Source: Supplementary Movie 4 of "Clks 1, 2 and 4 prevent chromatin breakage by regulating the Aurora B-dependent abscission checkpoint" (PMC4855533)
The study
The authors work with cultured human cells and ask whether the kinases Clk1, Clk2 and Clk4 have a role in the last stage of cytokinesis, when two daughter cells are still joined by a thin intercellular bridge with a midbody. They block the kinases with a drug or deplete them by siRNA.

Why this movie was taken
It is one of a set following the midbody over time in untreated and drug-treated cells. It shows human colon carcinoma BE cells treated with TG003, an inhibitor of Clk1, Clk2 and Clk4. The cells transiently express mCherry:tubulin, which labels microtubules, but this file is the grey phase-contrast view; the paper gives a fluorescence movie for the same condition separately. Single panel, 40x objective, 37 °C. Six frames, one every 5 min, covering 25 min; the printed clock (min:sec) runs from -10:00 to 15:00. The paper counts time from midbody formation, so zero is probably that moment. No scale bar.

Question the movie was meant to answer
With Clk activity inhibited, what happens to the connection between daughter cells, and when?

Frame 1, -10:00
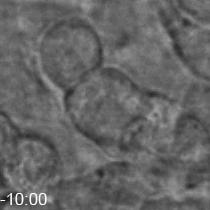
One colon carcinoma cell is about to divide and is probably still undivided. The best candidate is the large granular oval in the middle of the field, with a smooth margin and no furrow I can trace across it. The companion tubulin movie shows, at this clock time, one oval cell about 1.5 times longer than wide, without a waist. Its outline fits this granular cell in place, size and tilt, so both movies probably follow the same cell. Elongation without a waist fits anaphase, when the spindle lengthens and the actomyosin ring has yet to bite.

The smooth sphere pressed against one end is then a neighbour, not a sister; it has no tubulin counterpart, as expected of an untransfected cell. Another rounded edge abuts the opposite end, where cells overlap.

Normally the ring will pack central spindle microtubules into a thin bridge with a midbody, which ESCRT-III and microtubule-severing enzymes later cut; in one HeLa example the bridge microtubules were cut after about 55 min (PMC10390626). Clks 1, 2 and 4 are proposed to activate Aurora B at the midbody and so delay that cut (PMC8699595). TG003 removes their activity.

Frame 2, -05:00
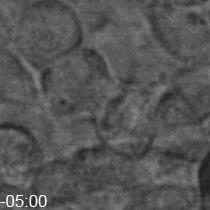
The cleavage furrow is probably now closing between the granular cell and a rounded body on the side away from the sphere. Its upper margin dips between the two, and opposite, below the granular cell, a second indentation leads into an arc around the rounded body. The two indentations pinch the pair into a dumbbell. The companion tubulin movie has become such a dumbbell here, longer than before and with a waist about 0.7 of the widest part, and its two lobes fall on these two bodies. A broad waist means the ring has ingressed only partly and cytoplasm is still widely shared.

The rounded body lies among overlapping cells, and part of a similar edge was already present five minutes ago, so phase contrast alone cannot prove it is the new daughter. The sphere keeps its contact with the granular cell while the whole field shifts together, which fits a neighbour adhering to the dividing cell.

In untreated BE cells the furrow is also well under way at this clock time, so ingression shows no clear Clk effect. The midbody has not yet formed.

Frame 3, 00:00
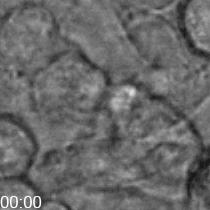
The furrow has probably finished ingressing, leaving the daughters joined by a narrow bridge. The granular cell has a rounded upper margin that ends in a sharp notch, beyond which a second broad cell begins, with a phase-bright patch just past the notch. In the companion tubulin movie, the two lobes are now joined by a thin, intensely labelled bundle. It lies beside this notch and patch, so clock zero does match the first compact midbody bridge. The ring has thus gone from a broad waist to a thin bridge within five minutes, as in the untreated cell, so furrowing seems unaffected by TG003.

Phase contrast does not resolve the bridge. The bright patch is probably a rounded-up part of the second daughter or a membrane fold beside the bridge. A bleb is possible, since cortical tension is often uneven late in cytokinesis, but this is a guess.

Borders changed across the whole field as position and focus shifted, so phase margins alone cannot give the speed of ingression. Tubulin is continuous between the daughters, so nothing suggests a cut yet.

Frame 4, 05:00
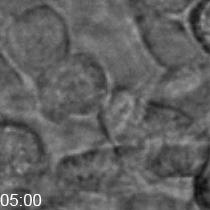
The bridge probably persists while membrane divides the daughters along the rest of the face they share. A distinct border runs from the notch beside the granular cell down to the cells below, and a bright cleft edges its upper part. This fits a furrow that has finished ingressing, with only a narrow link left. Borders also sharpened around unrelated cells, so focus may have made this one easier to see.

In the companion tubulin movie the bundle is still bright and continuous here, near the upper end of the border, and its second lobe falls on the oval beyond it. That makes these two cells the likely sisters. The bundle's brightest part lies on the granular cell's side, and tubulin dips toward the second daughter but does not break.

The phase-bright patch has become that oval with a darker centre, about as long as the border. It is therefore more likely part of the second daughter, perhaps its nucleus or thick cell body, than a bleb, which usually retracts within a minute or two.

Five minutes after midbody formation, the link is thus probably uncut despite Clk inhibition.

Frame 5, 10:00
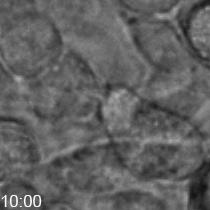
The bridge is probably beginning to fail while the daughter cells still lie side by side. The border still runs from the notch to the cells below, with the granular cell on one side and the second daughter's bright, granular lobe pressed against the other. Nothing in phase contrast marks a break. In the companion tubulin movie, however, the bundle is now a bright stub on the granular cell's side, and the link to the second daughter has thinned to a faint thread. Microtubules are thus being lost on one flank of the midbody, where severing enzymes normally clear them before ESCRT-III closes the membrane. In the untreated cell at this time the bundle is still thick and continuous.

The lobe's granular texture argues against a vacuole, and it probably is a thick part of the second daughter. A continuous upper margin and a large oval outline extend beyond it, but overlapping cells probably contribute, so they do not define the daughter's size.

The granular cell's margin has lost its halo and slopes gently. Margins elsewhere changed too, so focus explains this as well as flattening does.

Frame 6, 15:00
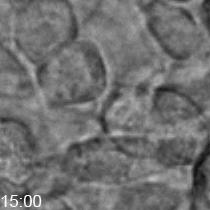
The daughters have probably lost their microtubule link. The granular cell is now a compact, rounded body with a clear edge around most of its perimeter, and a bright cleft separates it from the dark border of the second daughter's lobe. In the companion tubulin movie the link has gone at this moment: the granular cell keeps a short, dim stub pointing at its sister, with background signal between them. Their centres have also moved about 10% farther apart, a modest separation that fits release. The granular cell's sharper halo may owe something to focus. Upper cells also shifted relative to the cell at the lower left, so sliding neighbours may add to the separation.

The second daughter's margin is broken by a notch, beyond which lies another rounded contour. The tubulin signal sits mainly on the lobe, so that contour is probably an overlapping neighbour.

In the untreated cell the bundle is still continuous at 15:00 and beyond. Earlier loss under TG003 fits published work in which Clk inhibition impairs Aurora B phosphorylation and hastens midbody resolution (PMC8699595). One cell per condition cannot prove this, and tubulin loss does not by itself show membrane scission.

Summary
Late in cytokinesis, an actomyosin furrow reduces the link between daughters to a microtubule-rich bridge with a midbody. ESCRT-III and microtubule-severing enzymes then cut it, and Aurora B can delay the cut. TG003 was used to test whether Clk activity sustains that delay.

Phase contrast never resolves the bridge, but the companion tubulin movie fits this field in place, size, tilt and clock, so it probably shows the same cell. On that reading, the granular cell in the middle is the undivided mother at -10:00, and the smooth sphere beside it is a neighbour. By -05:00 a furrow pinches the mother into a dumbbell. At 00:00 the daughters meet at a notch, where tubulin forms a compact bridge. At 05:00 a border divides them along most of their shared face while the bridge persists. At 10:00 the bridge microtubules thin on the second daughter's side. By 15:00 they are gone, and a bright cleft separates a compact granular cell from its sister.

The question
With Clk activity inhibited, the microtubule link between the daughters is probably lost between 10 and 15 minutes after midbody formation. In phase contrast this shows only as a cleft and a rounder granular cell at 15:00, which focus or sliding neighbours could partly mimic; the timing comes from the tubulin movie. In the untreated cell, tubulin is still continuous between the daughters at 25:00, though thinning. The furrow closes on the same schedule in both, so the difference lies in how long the bridge lasts.

This fits published work in which Clks 1, 2 and 4 promote Aurora B phosphorylation at the midbody and their inhibition speeds midbody resolution (PMC8699595). It is one cell per condition, nothing here reports Aurora B, and loss of tubulin does not prove that the membrane has been cut.

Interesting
First, the bridge fails on one side: tubulin thins beside the second daughter while a bright stub stays with the granular cell. Severing may start on one flank of the midbody, leaving its remnant with one sister. The asymmetry is fairly certain, its cause is a guess. Imaging spastin and CHMP4B with a membrane marker would show whether the usual machinery cuts here, only earlier.

Second, the lobe beside the border shows an oval with a darker centre at 05:00, looks broad and granular at 10:00, and shows an oval again at 15:00. It probably belongs to the second daughter and may be its re-forming nucleus, but my confidence is low. Z-stacks with DNA and membrane labels would distinguish this from a fold or an overlapping cell.

Third, the daughters' centres move about 10% farther apart as the link disappears. They could be released by the cut, or pulling could help break a bridge already weakened by TG003. The movement is moderately certain, its role is not. Laser-cutting bridges in untreated cells, and traction-force imaging with and without TG003, could separate these.

